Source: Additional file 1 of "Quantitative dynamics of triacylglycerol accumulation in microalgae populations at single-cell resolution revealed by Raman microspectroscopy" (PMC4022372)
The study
The authors record Raman spectra from individual live cells of the unicellular oleaginous microalga Nannochloropsis oceanica IMET1, grown with or without nitrogen, to estimate the lipid content of each cell. One 532 nm laser (50 mW out of the objective) is used both to hold a cell and to record its spectrum, within one second per cell.

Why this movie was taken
To look at the impact of the laser on a microalgal cell. It is a screen recording of the Raman microscope software: a single camera view with no label, with X and Y axes in µm (about 215 µm across), a green 4 µm scale bar and instrument settings below (50x objective, stage XYZ coordinates). Per the methods, cells are washed, suspended in water and loaded in a glass capillary. The red circular crosshair and dotted red lines are software overlays; the crosshair presumably marks the laser position. The stage coordinates differ between the first and last frames, so the whole view may shift. Culture condition and frame interval are not stated; many frames are duplicates.

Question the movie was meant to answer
How does a cell behave before, during and after exposure to the laser?

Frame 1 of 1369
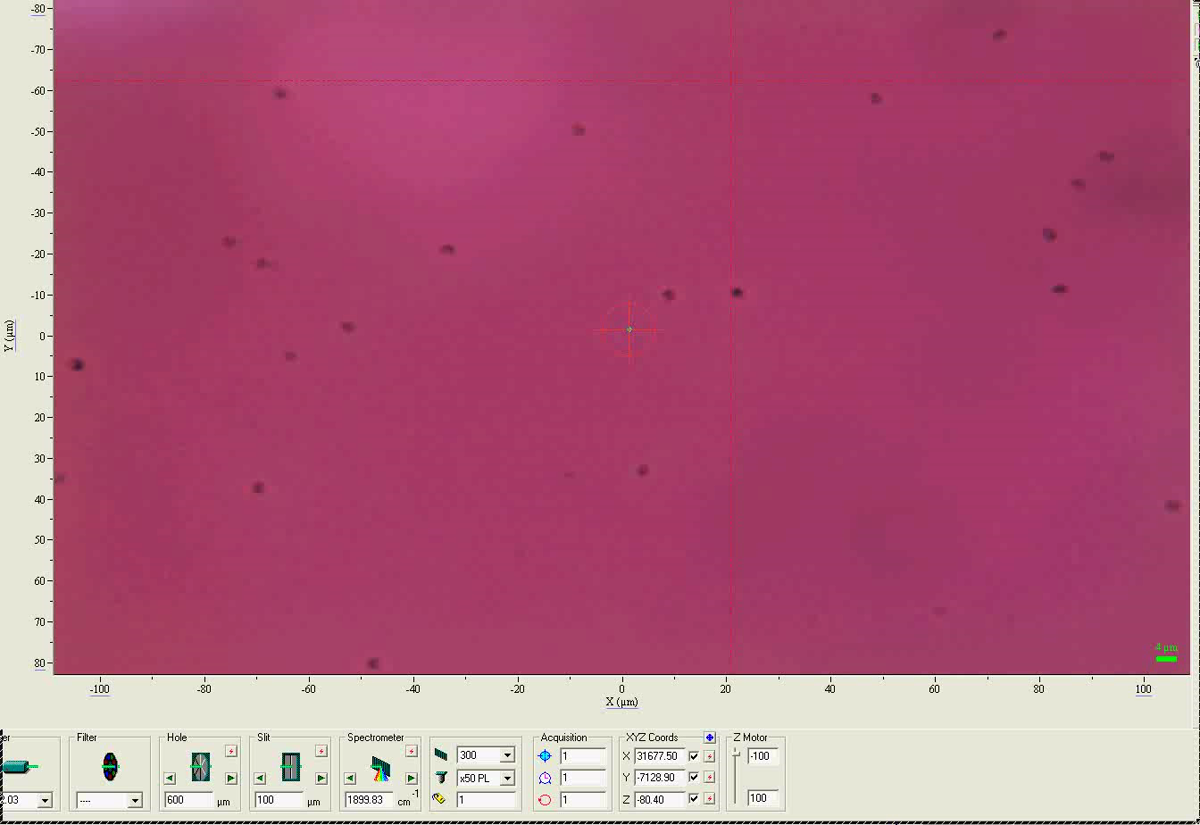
The cells are *Nannochloropsis oceanica*, single-celled marine algae about 2 to 4 µm across. Each has a tough cellulose-based wall, one chloroplast with chlorophyll a and carotenoids, and no flagella in its vegetative form. An unheld cell in water should therefore only jiggle by Brownian motion, sink or drift with the flow. When nitrogen runs short, growth slows and fixed carbon is diverted into triacylglycerol, stored in lipid droplets; the culture condition here is not stated.

The experiment asks what a focused 532 nm beam does to such a cell. A cell's contents refract more strongly than water, so the focus can pull the cell in and hold it while its molecules scatter light. Pigments absorb some of that light, carotenoids probably most at this wavelength, so heating or photodamage is possible.

At the start, about twenty cells lie scattered, mostly singly, as small dark bodies whose unequal sharpness suggests different depths in the capillary. None sits at the crosshair; the nearest is roughly 12 µm away, and no laser spot is visible. This looks like the state before exposure, although one frame cannot show whether cells are drifting, and at this resolution neither chloroplasts nor lipid droplets can be made out, nor viability judged.

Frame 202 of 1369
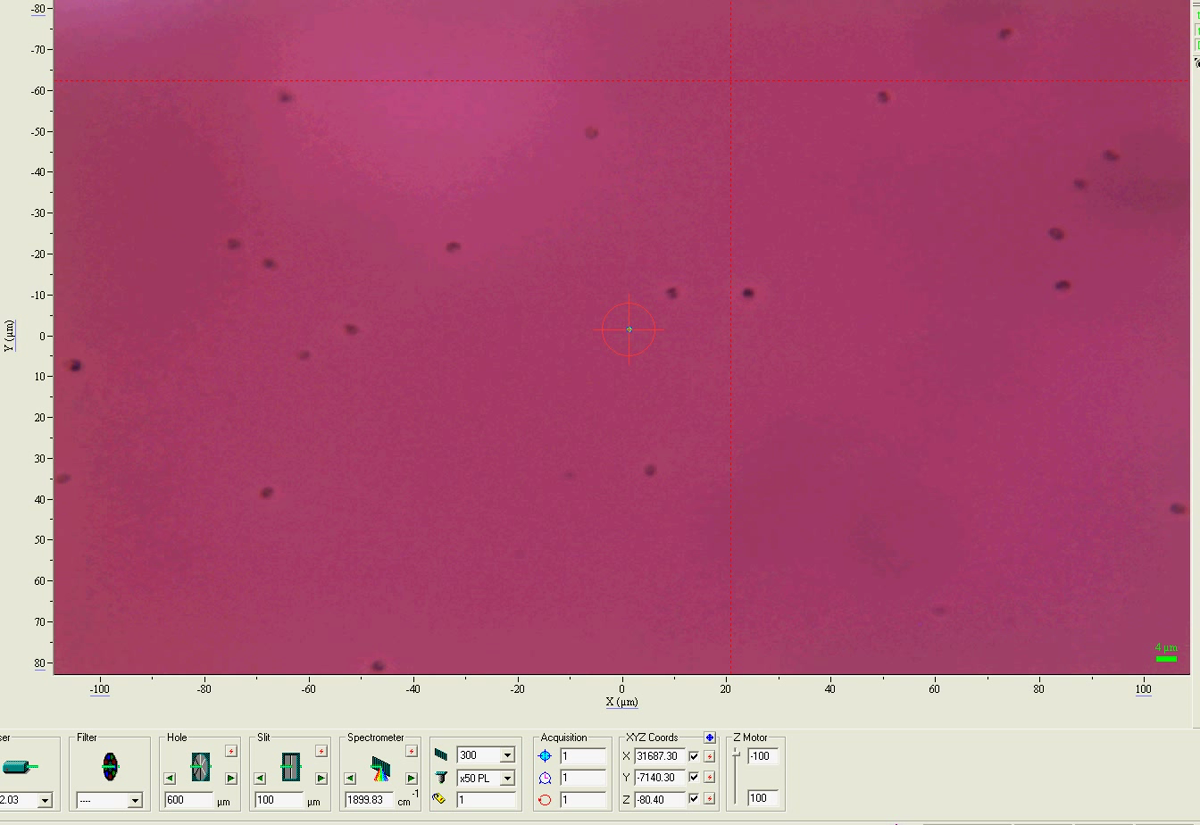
The cells are still unheld and move passively with the water. Most have crept about 0.5–2.5 µm the same way, to the right, which points to a slow shared drift in the capillary, probably residual flow. They do not move as a rigid sheet: of the two cells nearest the crosshair, the outer one advanced about 2 µm and the inner one about 0.7 µm, so their gap widened. Each also jitters by roughly 0.2 µm between camera updates, as Brownian motion would produce in bodies this small, and the inner cell jitters at least as much as the rest. Different drift speeds probably reflect different depths or wall contact.

The stage readout changes late in the interval, at about the time the camera picture stops updating, so a stage move could have begun without showing yet. The drift came before it. No cell has been drawn to the crosshair; the nearest remains about 12 µm away, and no laser spot or glow shows. This is the unexposed baseline: a trapped cell should stop sharing the drift and lose much of its jitter.

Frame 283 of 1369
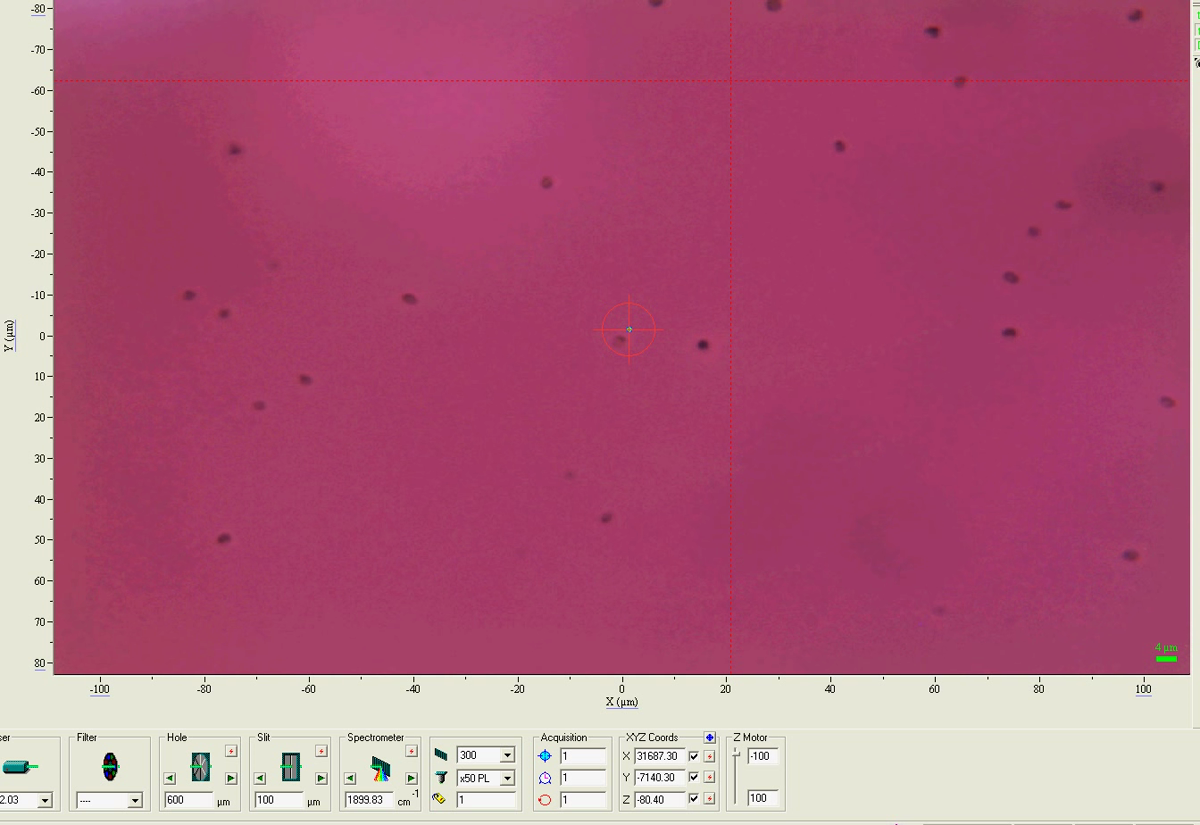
The operator's stage move brings one cell into the laser focus, where its pigments light up and then fade. Nearly all cells shift together by about 9 µm sideways and 12 µm down the view, after overshooting by about 20 µm, so they are carried and do not swim. As the inner of the two cells near the crosshair arrives at a point 3 µm from the crosshair centre, a compact glow about 1 µm across appears on it, strongest in the camera's long-wavelength channel. That point is blank when no cell occupies it, and no other cell glows. The glow is therefore probably chlorophyll fluorescence excited by the 532 nm beam, and the real focus lies slightly to one side of the crosshair mark.

The glow then fades, halving about every 15 frames while the cell stays in place, and the cell's usual dark body shows through. Fading at a fixed spot points to photobleaching; other algae also lose pigment fluorescence under a Raman beam (PMC3231231). A beam being turned down is possible but less likely. The fading glow hides part of the cell, so its small apparent shift in these frames cannot be read as optical pull.

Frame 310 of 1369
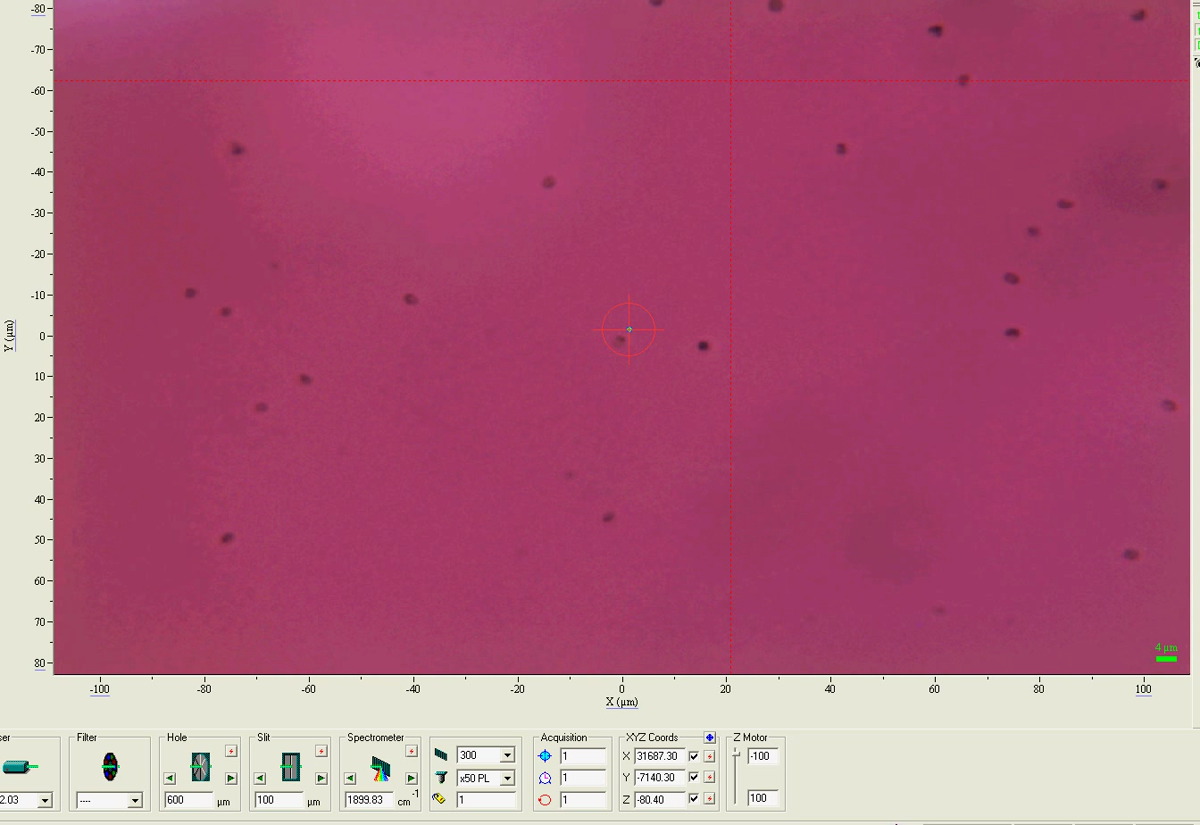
The exposed cell is now almost motionless at the focus while the last of its glow disappears. It shifts by only about 0.1 µm over the interval and stays 3 µm from the crosshair centre, at the place where the glow appeared, so that offset does not argue against trapping. The other cells move by 0–0.7 µm, more often to the right than any other way, which fits the slow drift with Brownian jitter added. The stage readout stays constant.

Optical holding would explain why this cell has lost the jitter it showed before it reached the focus. The beam could also be pressing it against the capillary wall, and a few distant cells are nearly as still over so short a time, so the difference is only suggestive yet. The cell's body darkens slightly and then levels off, as expected when the pigment fluorescence that overlay it is nearly used up. It keeps its outline, with no sign of bursting.

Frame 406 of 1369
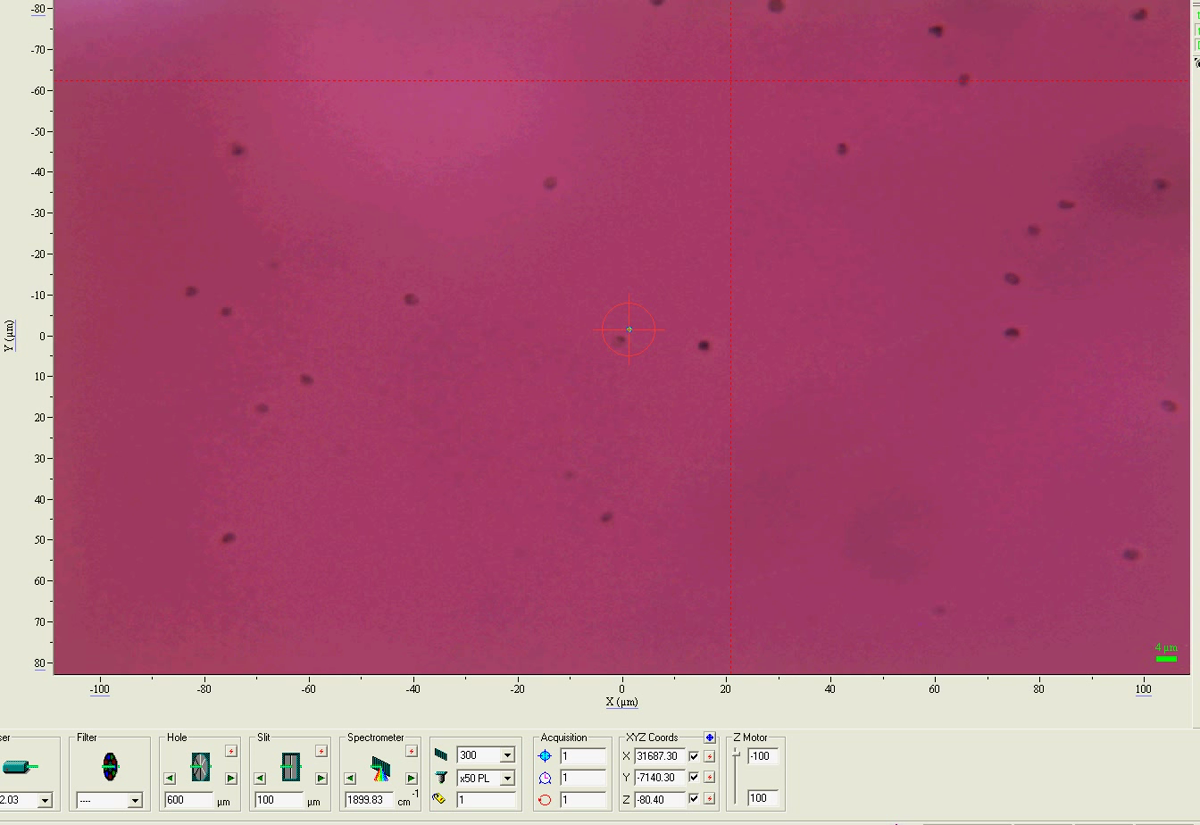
The exposed cell stays pinned at the focus until the camera picture stops updating. In the updates since it settled there, it steps only about 0.03 µm at a time, no more than fixed dirt does, while most other cells step about 0.1 µm. The same cell stepped about 0.3 µm before it reached the focus. This favours a cell held by the beam, or pushed by it against the wall, although a chance contact with the wall would look the same. The few other cells that shift do so by less than about 0.5 µm, early on and mostly to the right.

After that, every cell freezes together, because the camera picture is no longer refreshed. A free 3 µm cell in water should wander by roughly half a micrometre in a second, so such stillness in all cells at once cannot be biological, and nothing later in the interval can be read as trapping.

The exposed cell's glow does not return and its dark body no longer changes, so bleaching of the fluorescing pigment appears complete or nearly so.

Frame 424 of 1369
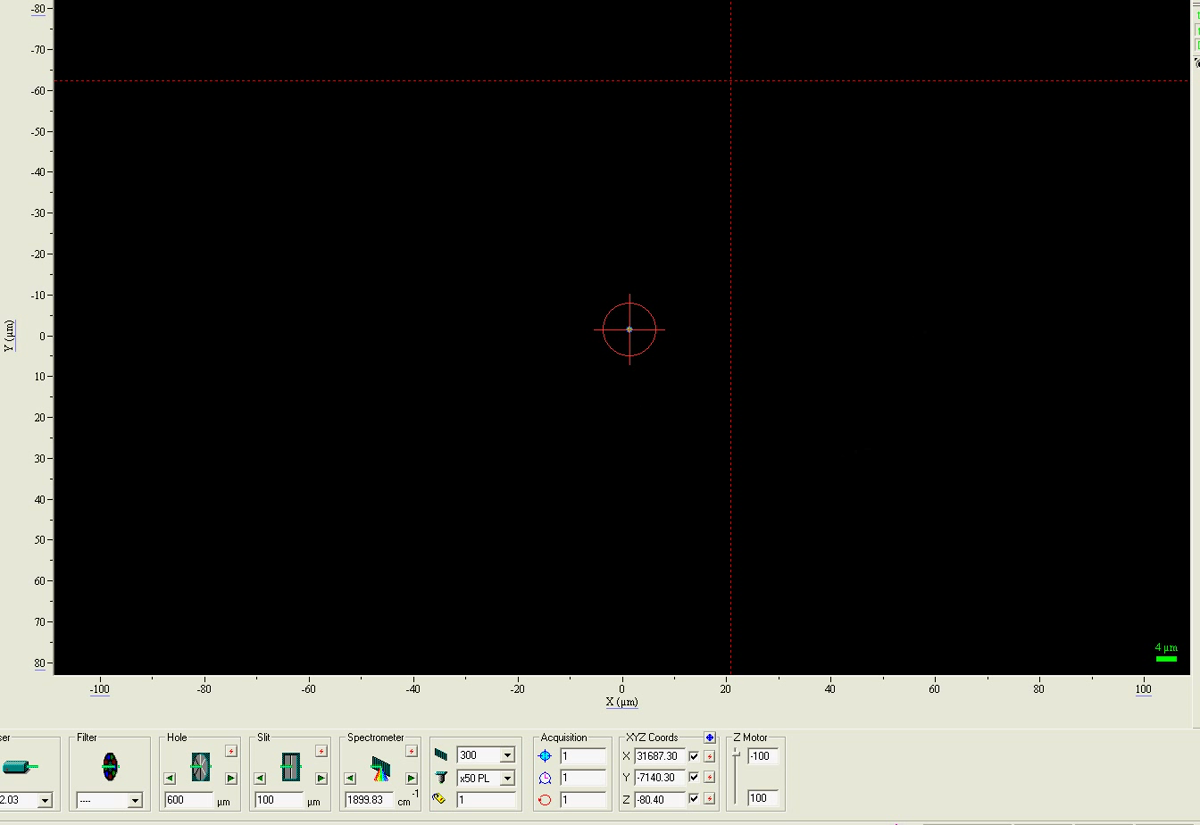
The cells have dropped out of view all at once, because the camera no longer receives transmitted light rather than because of anything they did. The instrument has probably diverted its light path from the camera to the spectrometer, although a lamp or camera interruption would look the same. The stage readout is unchanged, so the exposed cell is probably still at the focus, about 3 µm from the crosshair mark. The picture had already stopped updating before it went dark, so its last movements were not recorded.

If the beam remains on, it is still holding and heating this cell unseen, and any pigment left in it may still be bleaching. No filter appears to be selected, so the beam may be unattenuated. The small mark at the crosshair centre is as bright as it was in the lit view and merely stands out against the dark background, so it belongs to the software overlay and is not a laser spot. No glow shows at the focus itself. The test will be where the cell is, and how it looks, when the view returns.

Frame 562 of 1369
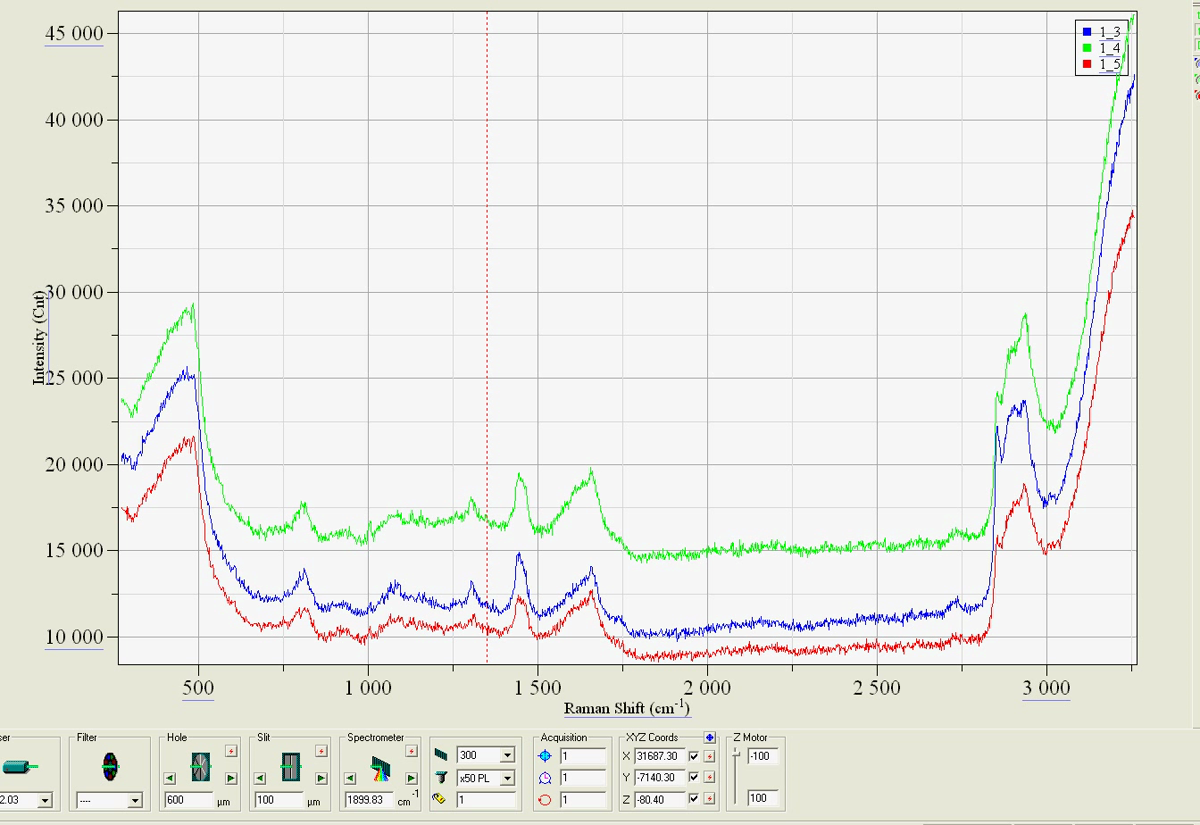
Focused laser light has excited vibrations in molecules of one or more cells, as three spectra replace the dark camera view. This supports the dark view being a switch to spectral recording, but the traces could be earlier saved spectra or other cells.

CH₂ bands near 1300, 1445 and 2850 cm⁻¹ report mainly lipid chains. The band near 1655 probably mixes lipid C=C, protein and water; the one near 2935 is CH₃-rich, largely protein plus lipid. The hump below 500 and band near 800 are probably capillary glass, and the climb past 3100 mostly water. Trace 1_3 has the strongest 2850 relative to 2935, about 0.86 against 0.65 in the other two, suggesting a more lipid-rich sampled volume. No clear ester peak near 1745 stands out, so triacylglycerol cannot be singled out here.

Carotenoids, resonantly enhanced at 532 nm, should give strong bands near 1157 and 1525, yet neither is evident. Bleaching is the likely reason. In other algae studied at 532 nm, cells are deliberately bleached until the carotenoid band near 1520 falls below the lipid bands (PMC4595058), and the cell at the focus here has already lost its glow. These traces cannot yet be tied to that cell.

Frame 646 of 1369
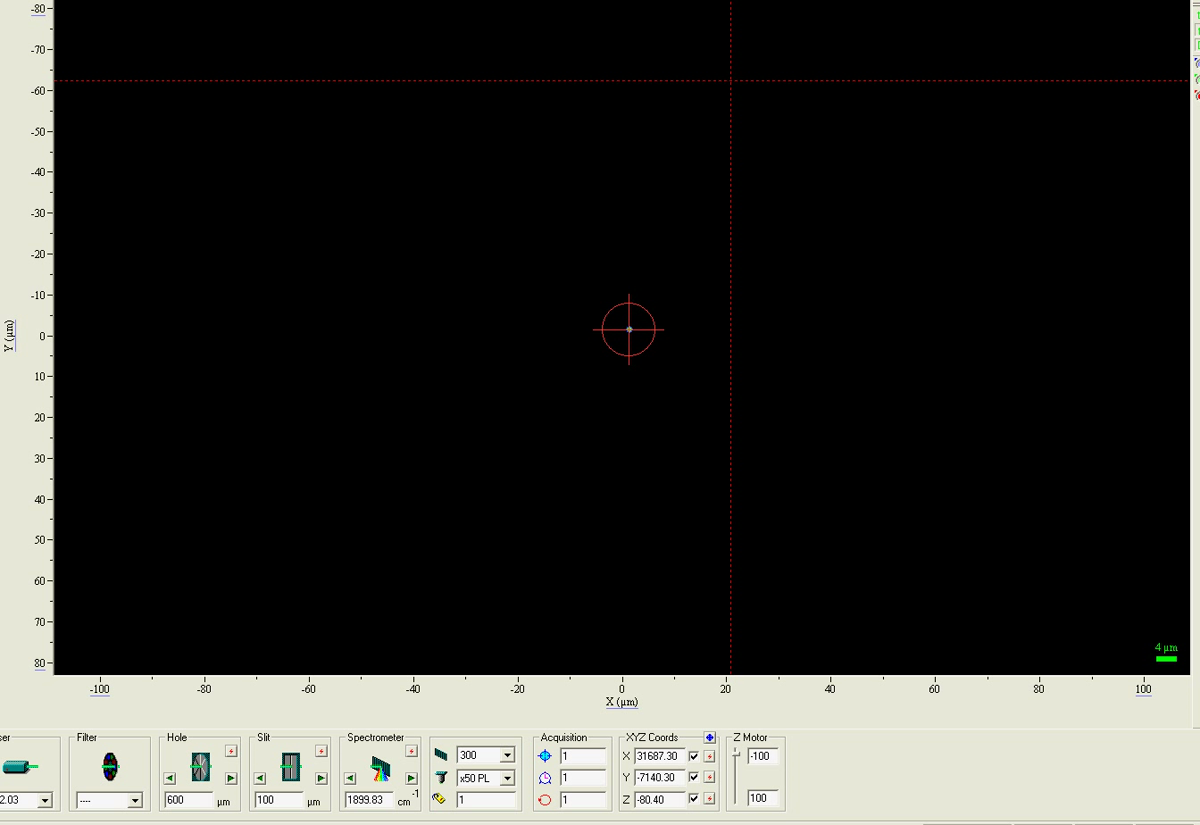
The cells are still hidden, so this interval shows no response to the laser. The spectra stay exactly the same for as long as they are displayed, so they are a stored result rather than a live recording of a cell changing under the beam. The software has then gone back to the dark camera view, with no transmitted light and the same stage readout, so the operator has not deliberately moved a new cell to the focus. The exposed cell may still be there, or it may have drifted away unseen.

The traces show that some cell was measured, but they cannot date any loss of carotenoid signal. Low pigment content could explain that loss as well as bleaching, although the fading glow seen earlier makes bleaching the better guess.

No glow shows at the focus. If the beam is on, absorbed light could be heating the cell held there, but only its reappearance can test this.

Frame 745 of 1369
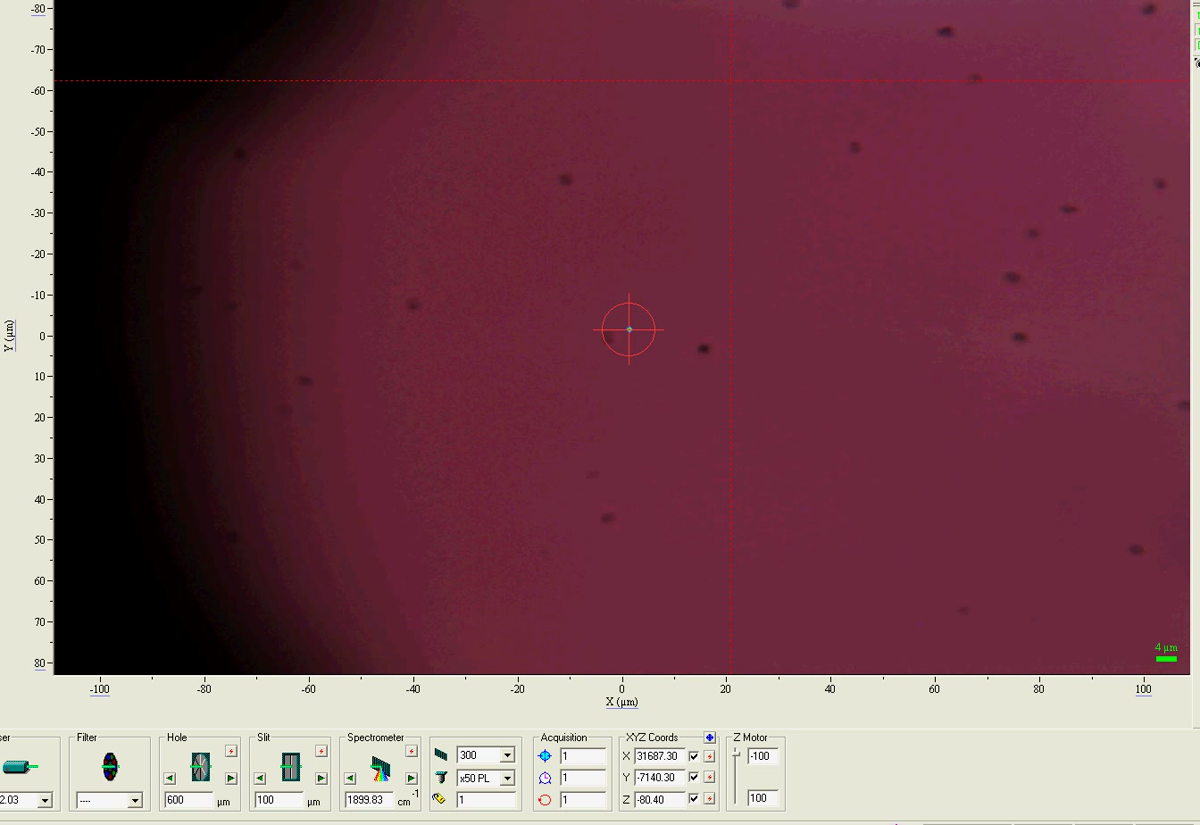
The cells come back into view, and the exposed cell proves to have been left behind while the others drifted on. Transmitted light re-enters from one side, probably as an optical element swings out of the path. The picture slides by 1–2 µm at each stage of this, with the stage readout constant, so only positions relative to other cells can be compared. On that basis, every other cell that can be matched has advanced about 2–6 µm to the right of the exposed one, and its gap to its outer neighbour has grown from 16 to about 18 µm.

A cell held at the focus through the darkness would give this result. Contact with the wall would too, and Brownian wandering could exaggerate it, although it falls behind all of about twenty cells. The others were clearly free. It lies about 4 µm from the crosshair centre in this displaced picture, so the offset is no argument against capture.

The cell is intact and does not glow again, as expected if its fluorescing pigment was already bleached, or if the beam is off. The remaining shadow and altered tint are incomplete illumination, and subtle photodamage would not show.

